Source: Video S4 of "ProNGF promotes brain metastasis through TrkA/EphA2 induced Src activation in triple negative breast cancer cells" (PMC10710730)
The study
The authors use cultured human blood-brain barrier models, brain slices, 3D matrices and mouse xenografts to test whether the growth factor precursor proNGF, and the receptors TrkA and EphA2, affect how triple-negative breast cancer cells behave at and in the brain.

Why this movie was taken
To follow activity of the kinase Src in living cancer cells placed on the barrier model (human brain-like endothelial cells on a Matrigel-coated filter, cocultured with human pericytes). The cells are MDA-MB-231 expressing kinase-dead TrkA and an ECFP/YPet FRET biosensor for Src. proNGF is given on the abluminal (brain) side, and the view is from that side. Colour shows the biosensor emission ratio as a false-colour scale; no colour key is visible, but yellow-white presumably means a higher ratio (more Src activity) than blue-purple. Single panel; only biosensor signal is shown. The printed clock runs from 00:00 to 07:40 hours (read as hours:minutes). The scale bar length is not stated for the movie.

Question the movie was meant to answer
Does the Src biosensor signal in a cancer cell on the barrier model change over time, and if so when and where?

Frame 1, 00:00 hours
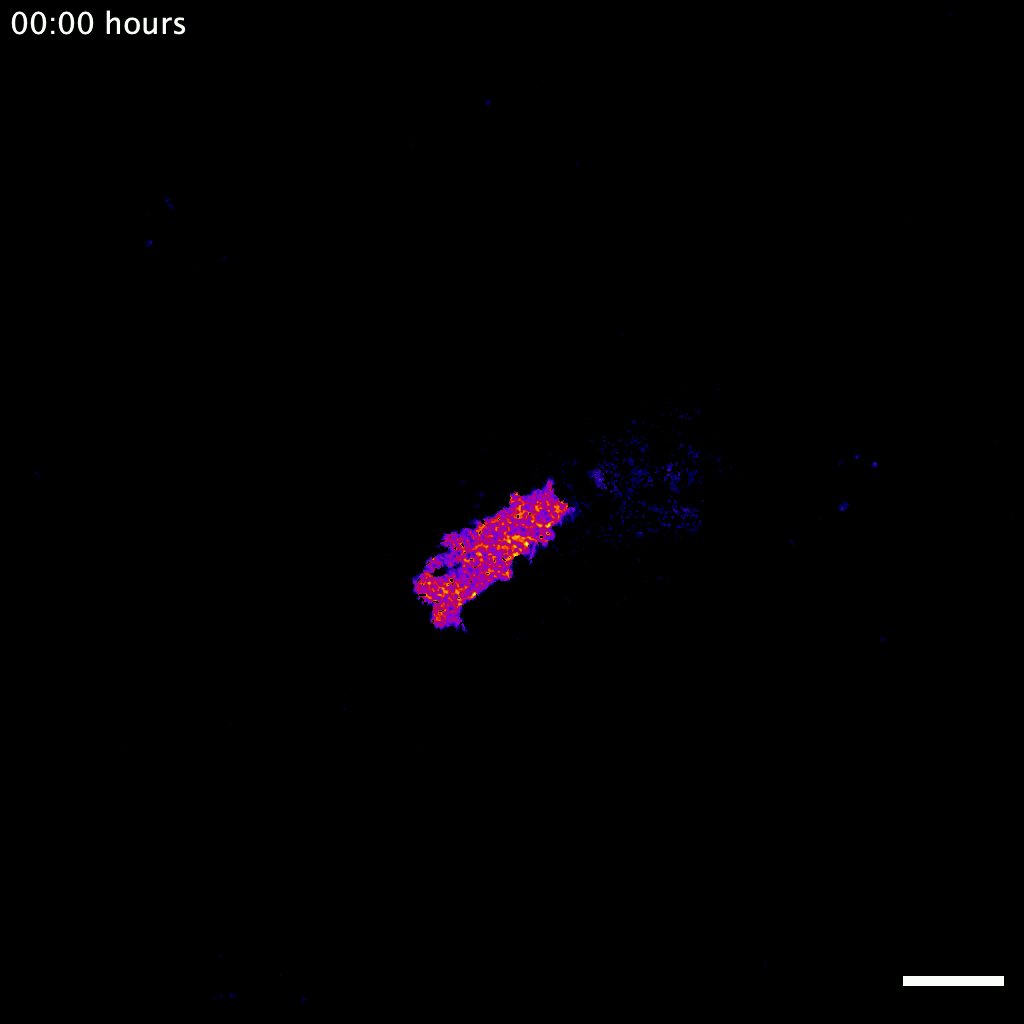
The system is a breast cancer cell meeting a reconstructed blood-brain barrier. Brain-like endothelial cells, kept tight by pericyte signals, normally restrict passage into the brain, and a metastatic cell must adhere, remodel its adhesions and push between or through them. Src, a membrane-associated tyrosine kinase, helps drive that adhesion turnover and protrusion in many cells. In this type of biosensor, Src phosphorylates a substrate peptide that then binds the sensor's own SH2 domain, separating the cyan and yellow proteins and raising the ratio (PMC2517613); phosphatases reverse it. Because this TrkA cannot signal through its own kinase, the experiment asks whether abluminal proNGF can still engage Src by another route, perhaps a partner receptor such as EphA2.

At the start, one MDA-MB-231 cell is elongated, with short spiky protrusions and a small gap near one end, suggesting it is already spread and attached. Its ratio is mostly intermediate, with small high patches scattered along the body rather than gathered at one pole, so Src appears to have some patchy basal activity without clear polarity; pixel noise may contribute to the speckle. The faint neighbour is probably a second cancer cell out of focus: the paper's luminal-view movie, apparently of the same field, shows a bright cell there and a rounded profile partly over this cell. The spread cell therefore probably lies on a deeper, abluminal plane, but the unlabelled barrier leaves its exact position open.

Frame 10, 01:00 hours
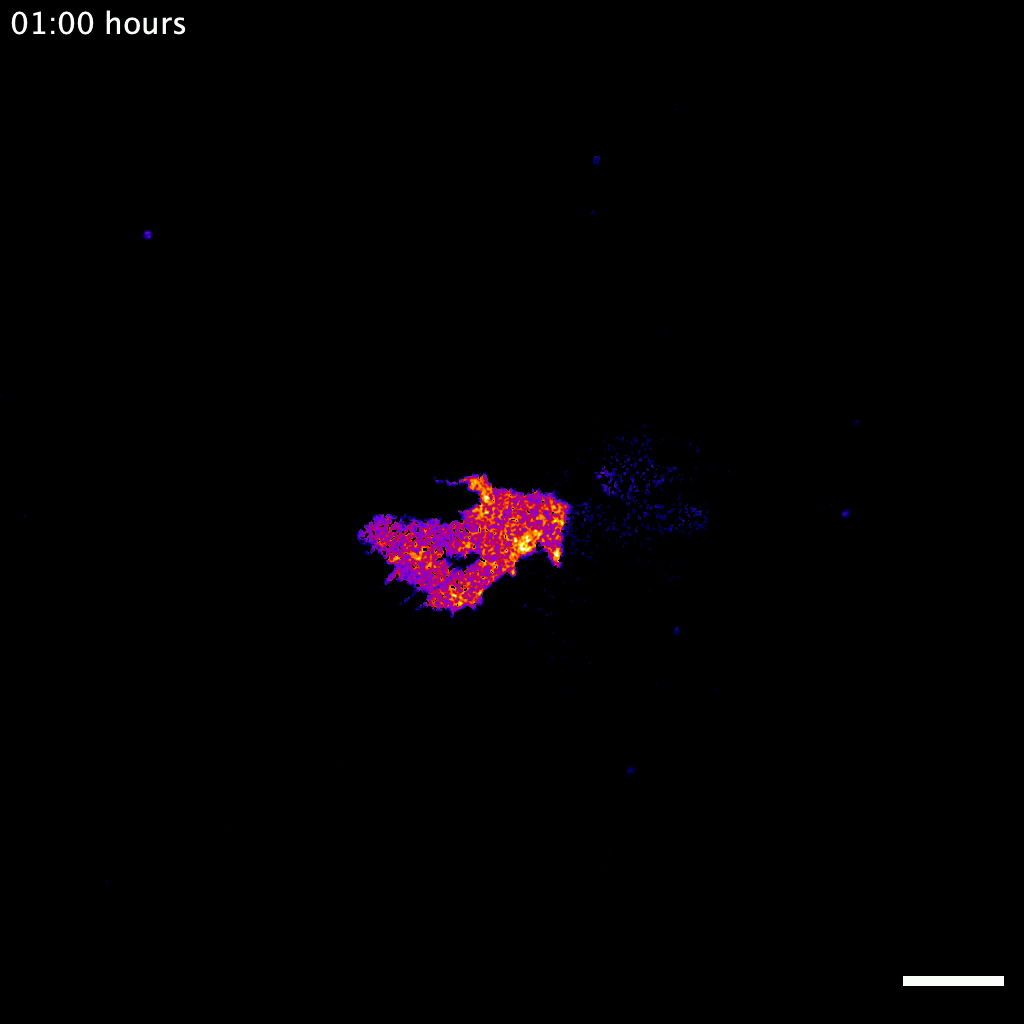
The cancer cell is actively probing its surroundings and spreading, while its initially patchy Src activity becomes more regional. By 00:20 it has sent out thin, filopodium-like processes on both flanks near the end facing the dim neighbour. Most of these are gone or repositioned by 00:40, a turnover fast enough to suggest actin-driven exploration. By 01:00 the cell is broader: its opposite end has advanced as a lobe, and a stubby, hooked process with a raised ratio stands on one flank.

A high-ratio patch gathers along the other flank by 00:40 and is still there, stronger, at 01:00, so it outlasts the flicker of the speckle. Src is probably more active there, perhaps at adhesions being remodelled. The advancing lobe stays mostly intermediate to low, so high Src does not simply mark the edge gaining ground. proNGF could be driving this, but spreading and integrin engagement alone could also raise Src, and no untreated cell is shown.

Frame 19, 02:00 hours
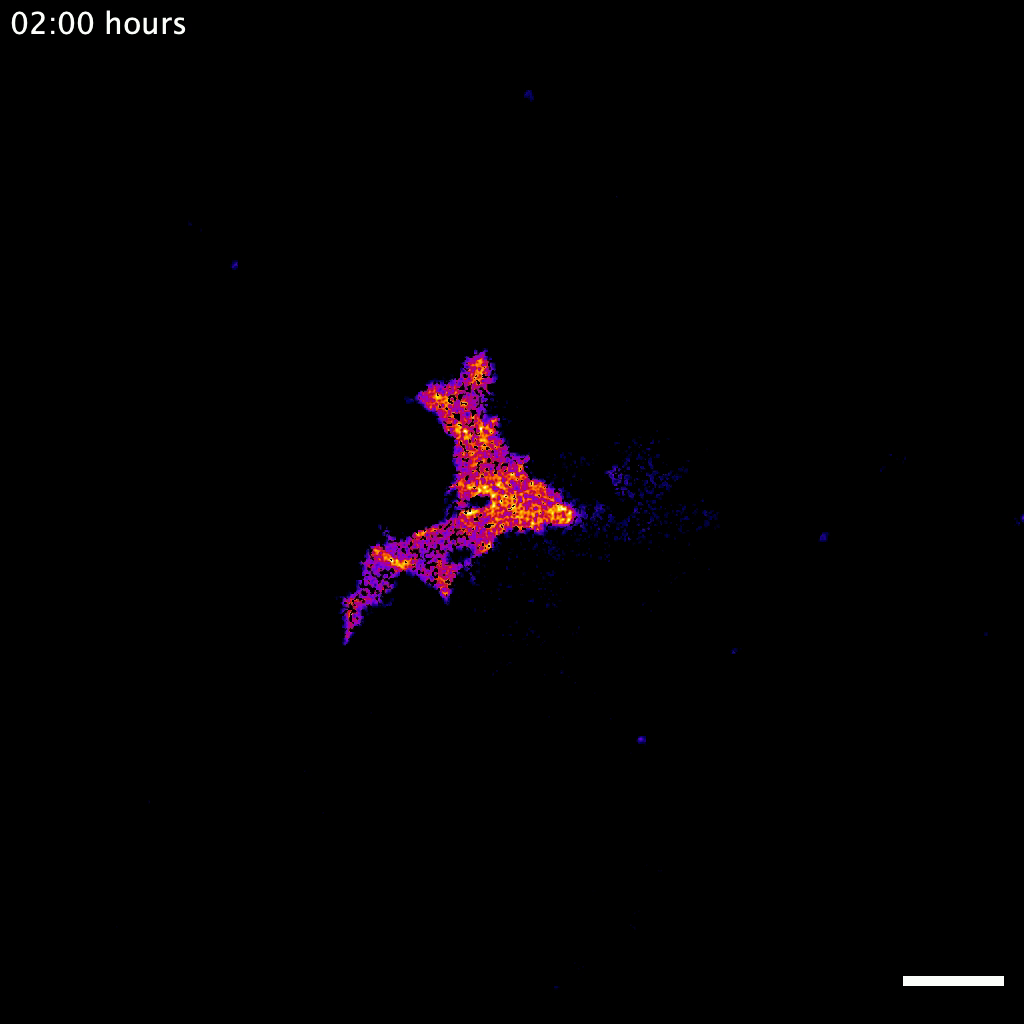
The cancer cell reorganises from a broad, spread shape into a branched one with competing protrusions, while its highest Src activity stays mostly in the shared body. The hooked process grows into a thick arm by 01:40 and has forked by 02:00, probably through actin-driven extension anchored by new adhesions. The opposite lobe narrows into a bent, tapering arm. The gap in the cell is widest at 01:20 and then shrinks as the strand around it is remodelled, leaving a short spur by 02:00, when a new, smaller slit appears in the angle between the two arms.

The hooked process had a raised ratio before it lengthened, which fits Src helping to start it. Yet at 01:40 its tip is low, with a hot spot just behind, and only by 02:00 are both fork tips raised. Src may therefore follow adhesion turnover more than extension itself. The earlier flank patch has given way to high activity across the body, including the end facing the dim neighbour. Thin arms give weak signal, so their ratios are less certain. Crossing of the barrier cannot be judged.

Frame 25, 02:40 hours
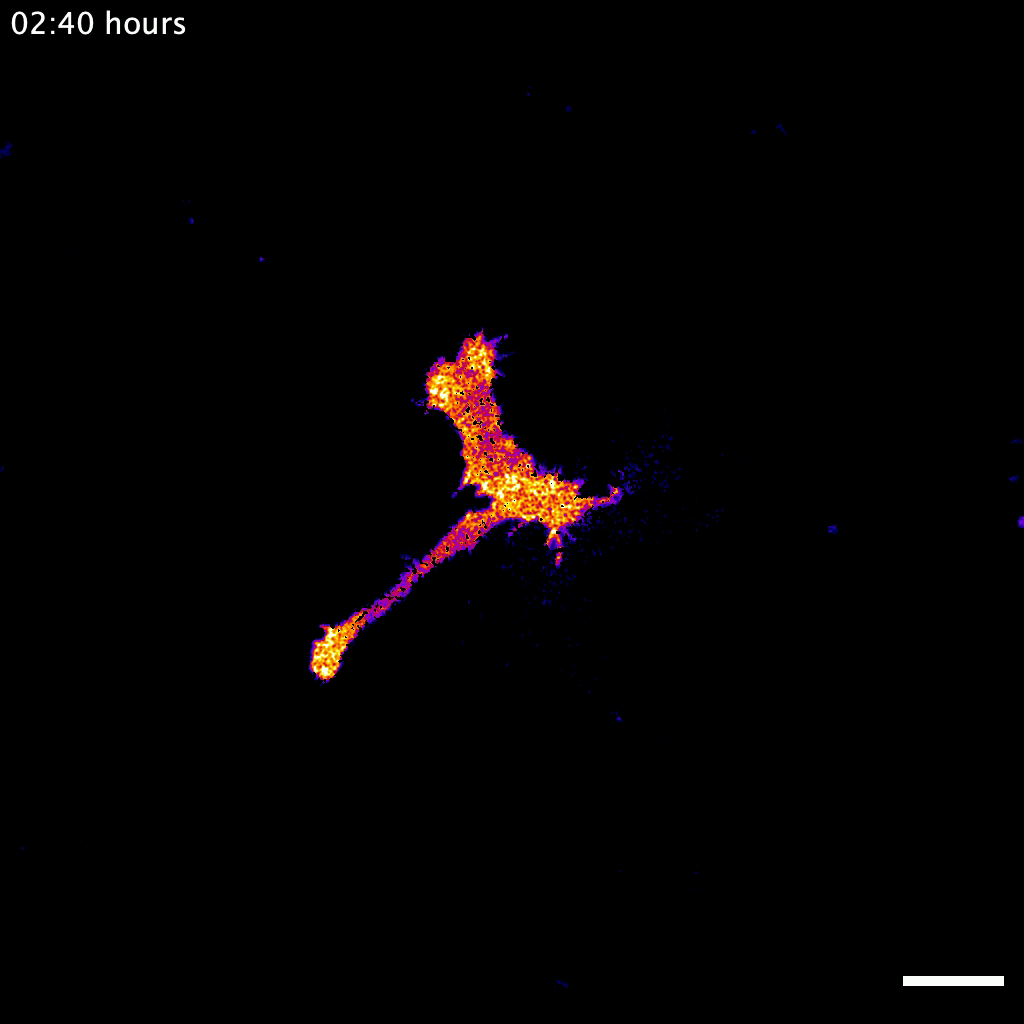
The cancer cell's Src signal is now concentrating at its ends and in the body, while the connecting arms stay lower. The bent, tapering arm thins into a nearly straight shaft with a swollen tip. That tip was low at 02:00, is high by 02:20, and stays high as it edges forward and enlarges by 02:40. Straightening suggests the arm is under actomyosin tension between an anchored tip and the body, with Src probably turning over adhesions at the tip. This weakens my earlier suggestion that Src follows turnover more than extension: here the two coincide, and which came first is unresolved.

The slit between the arms opens into a cleft by 02:20, as its outer strand parts or retracts, while the older gap closes and its spur is absorbed. Both fork tips round up and brighten. The end facing the dim neighbour, pointed at 02:20, has blunted by 02:40 and reaches a hooked process to that neighbour's edge, so the cell is probing toward it.

The ratio also rises across most of the cell, just as the neighbour's haze fades sharply. Opposite changes in two cells suggest a shift of the focal plane, so part of this rise may be optical; the tip rises far more, which fits a local change better. Whether proNGF drives either remains untested here.

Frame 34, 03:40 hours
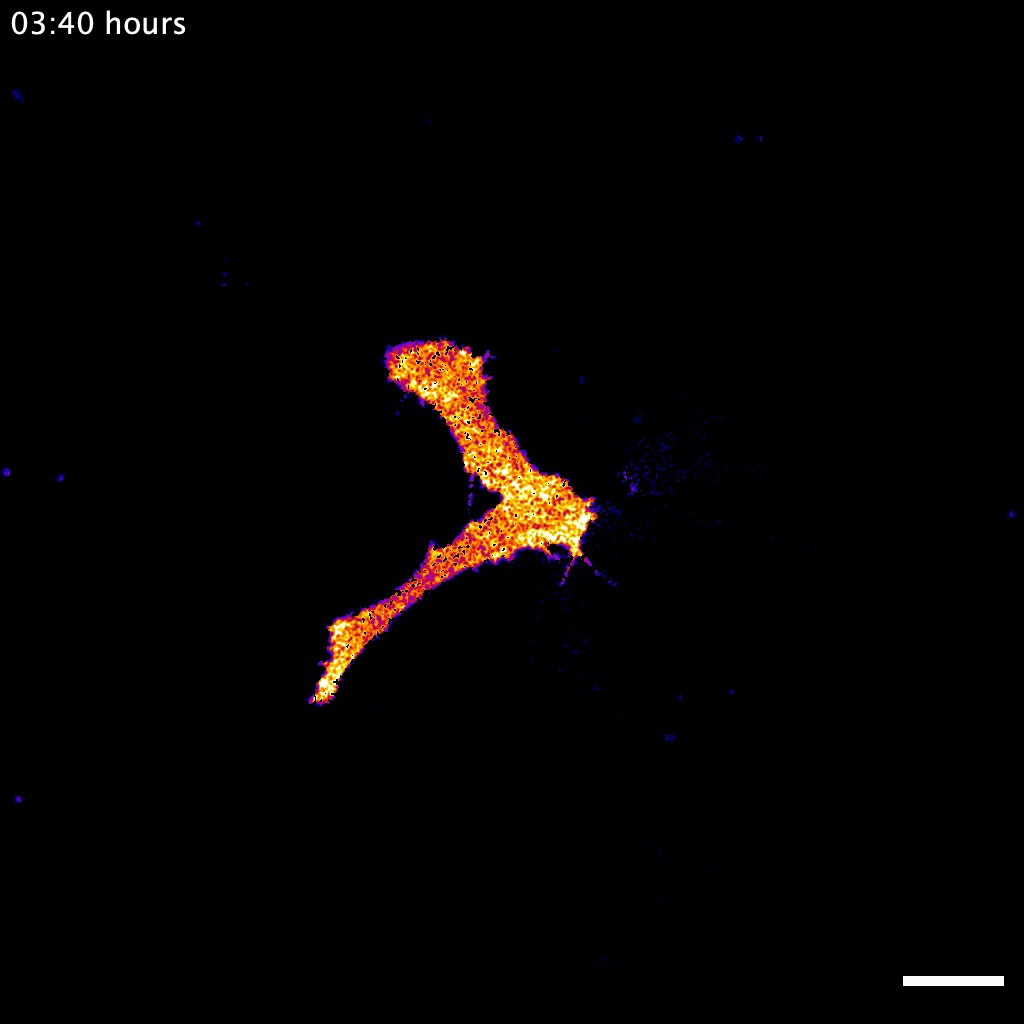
The cancer cell consolidates its protrusions. The two fork tips join by 03:00 into one blunt end, still notched at 03:20, which by 03:40 is a smooth, broad fan leaning away from the dim neighbour. Branched actin probably fills the space between the former tips, replacing spikes with a lamella. The hooked process at the neighbour's edge has withdrawn by 03:00, but two thin ones point toward that cell again at 03:20, so probing continues without a lasting bridge. The long arm's shaft thins to a thread at 03:00, then thickens steadily, probably as cytoplasm flows in and the membrane widens, while its anchored tip creeps forward and narrows.

The ratio stays high at that tip throughout, making it the most persistent hot zone so far and fitting sustained adhesion signalling. Elsewhere the ratio dips along the fan-bearing arm and shaft by 03:20, then rises almost cell-wide by 03:40, strongly at the blunt end facing the neighbour. The neighbour's haze does the reverse, returning as this cell dips and fading as it rises, so a drifting focal plane probably explains part of both changes. The shaft's ratio follows its thickness and the fan's rim stays low, so weak signal in thin regions may add to the pattern, including the low shaft I described earlier.

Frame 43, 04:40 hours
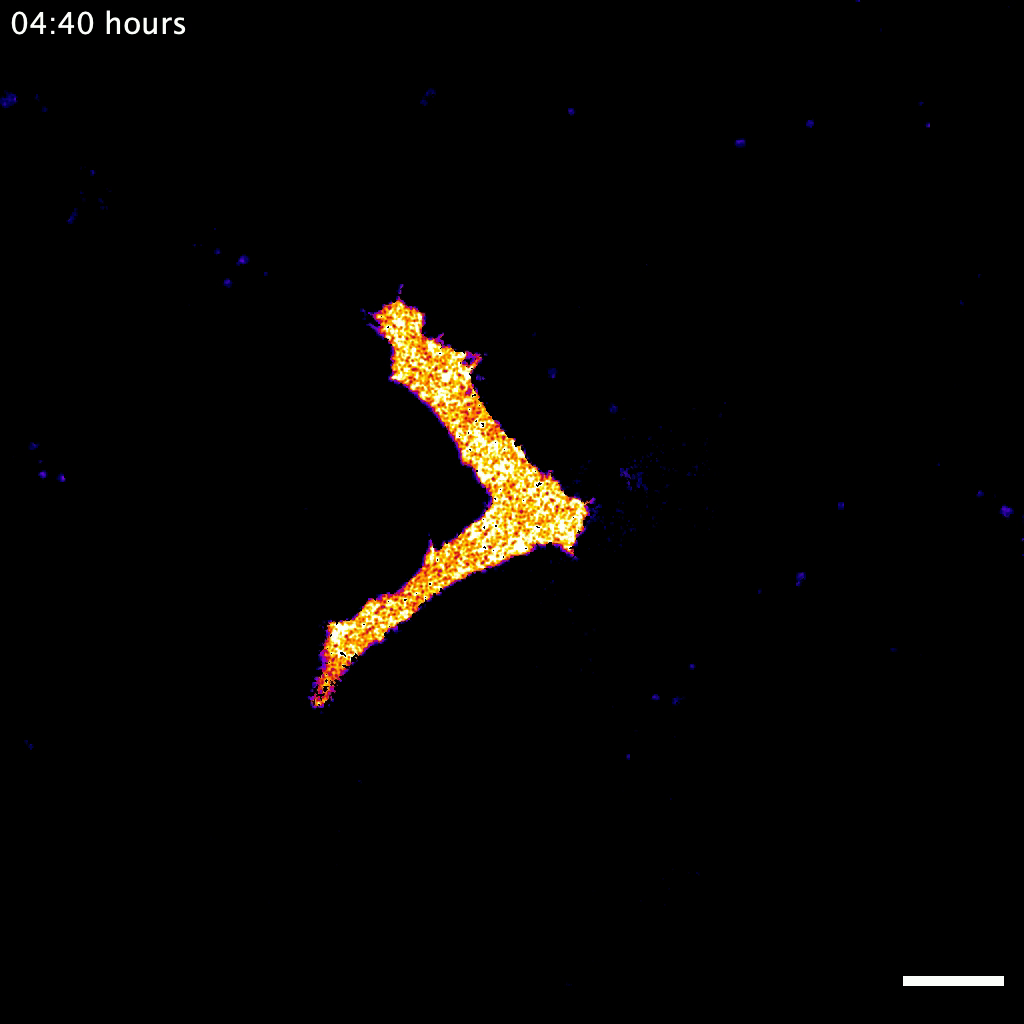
The cancer cell now shows a high Src biosensor ratio almost throughout while it extends its fan-bearing arm. The largest rise comes by 04:00, across the fan and shaft, and then plateaus. The shaft is still slender at 04:00 yet already high, so thickness alone cannot explain its ratio as I suggested. However, gaps in the cell's signal close and the neighbour's haze fades further over the same 20 minutes, so sharper focus on this cell probably contributes. About an eighth of the cell now sits at the top of the colour scale, so a further rise there would not show. A real cell-wide rise would fit broad receptor or integrin input, but the frames cannot separate that from focus and do not identify proNGF as a cause.

The long arm's tip does the opposite: its ratio falls by 04:00 and only partly recovers, ending its run as the most persistent hot zone. It barely moves, so an anchored tip does not require a high ratio, though the tip may simply be leaving the plane that favours the rest of the cell.

The fan narrows, grows spikes, and by 04:40 pushes out a knob bearing filopodium-like processes. Actin assembly has probably refocused there, with the ratio high in the knob as it advances.

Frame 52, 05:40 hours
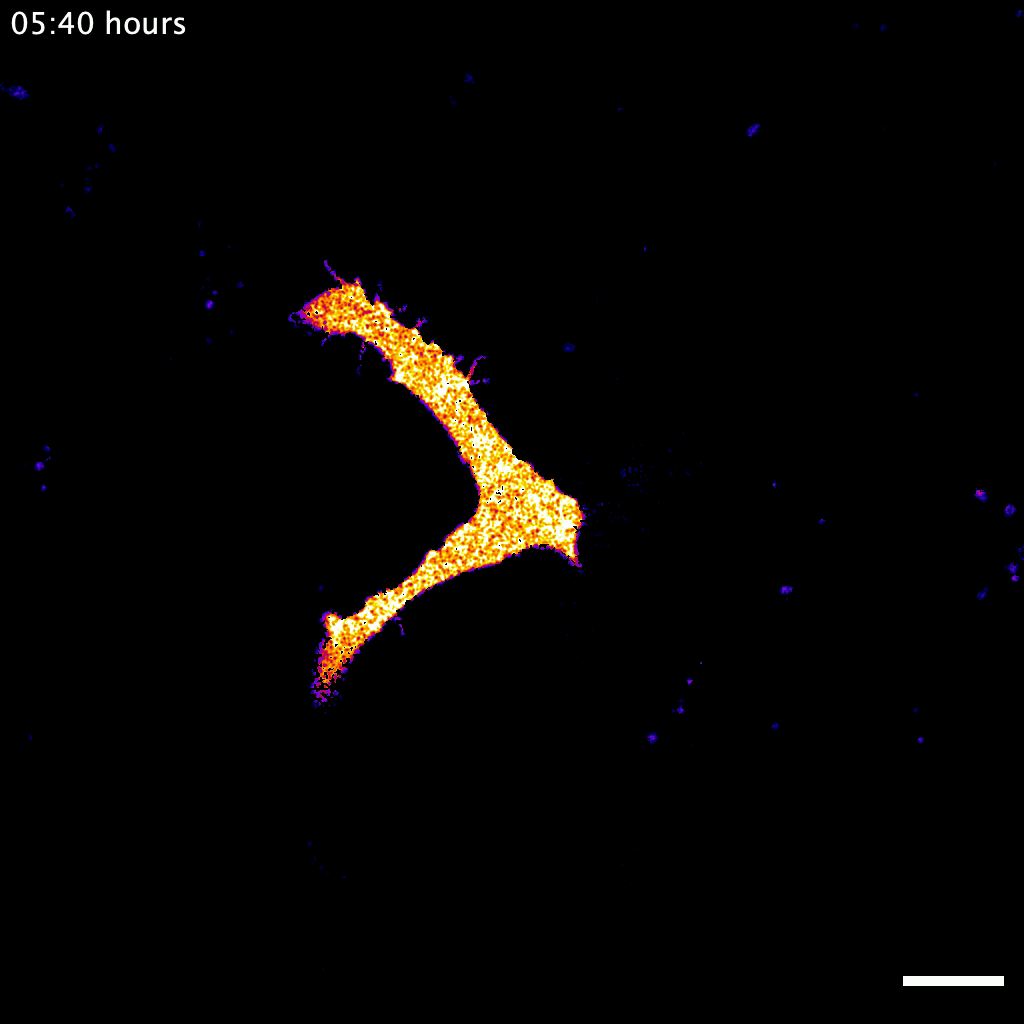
The cancer cell keeps lengthening its fan-bearing arm and steers it away from the dim neighbour, while its body barely moves, so this is still elongation rather than migration of the whole cell. The knob sends out a pointed side process by 05:00, which reaches further by 05:20. By 05:40 its base has filled into a tapered lobe, probably as branched actin spreads between the first spikes. The arm behind narrows and carries fine lateral processes, either new filopodia or retraction fibres left at old adhesions.

Src activity stays high through the body and both shafts, but the newest tip is low at 05:20 and only intermediate by 05:40. High Src in the advancing knob was therefore not a lasting feature of this front; as with the earlier fork tips, a raised ratio may follow extension, though thin cytoplasm could lower it too.

The long arm's shaft thins near its tip yet stays high, again arguing against thickness alone. Its tip holds position but ends patchy and low, perhaps a weakening or out-of-focus anchor.

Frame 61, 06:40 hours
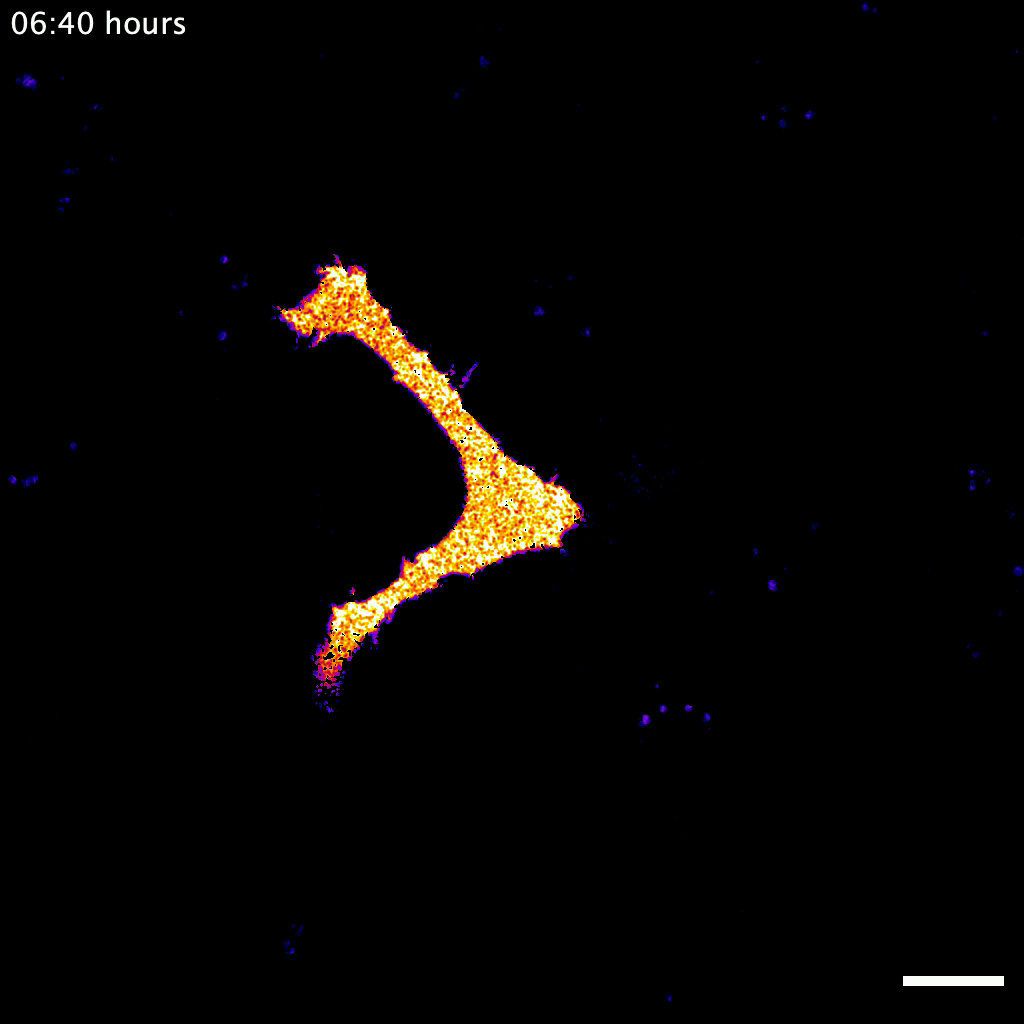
The cancer cell has nearly stopped lengthening its fan-bearing arm and is reshaping it instead. The tapered lobe flares by 06:00 into a two-cornered end, probably as branched actin spreads it between adhesions, and the pointed corner then reaches only slightly further. Behind it the shaft narrows steadily, which fits actomyosin tension. One lateral process stays in place as the shaft edge withdraws, favouring a retraction fibre there over a new filopodium.

Src activity in the pointed corner is still low at 06:20, with a low patch at its base, and both are high by 06:40. This again fits a raised ratio following extension, perhaps as new adhesions mature, although thickening could contribute.

The body retracts its spur near the dim neighbour and fills slightly into the angle between the arms, without net migration. Its ratio remains at the high plateau. The long arm's tip holds position, patchy and low, while the swelling just behind it stays high.

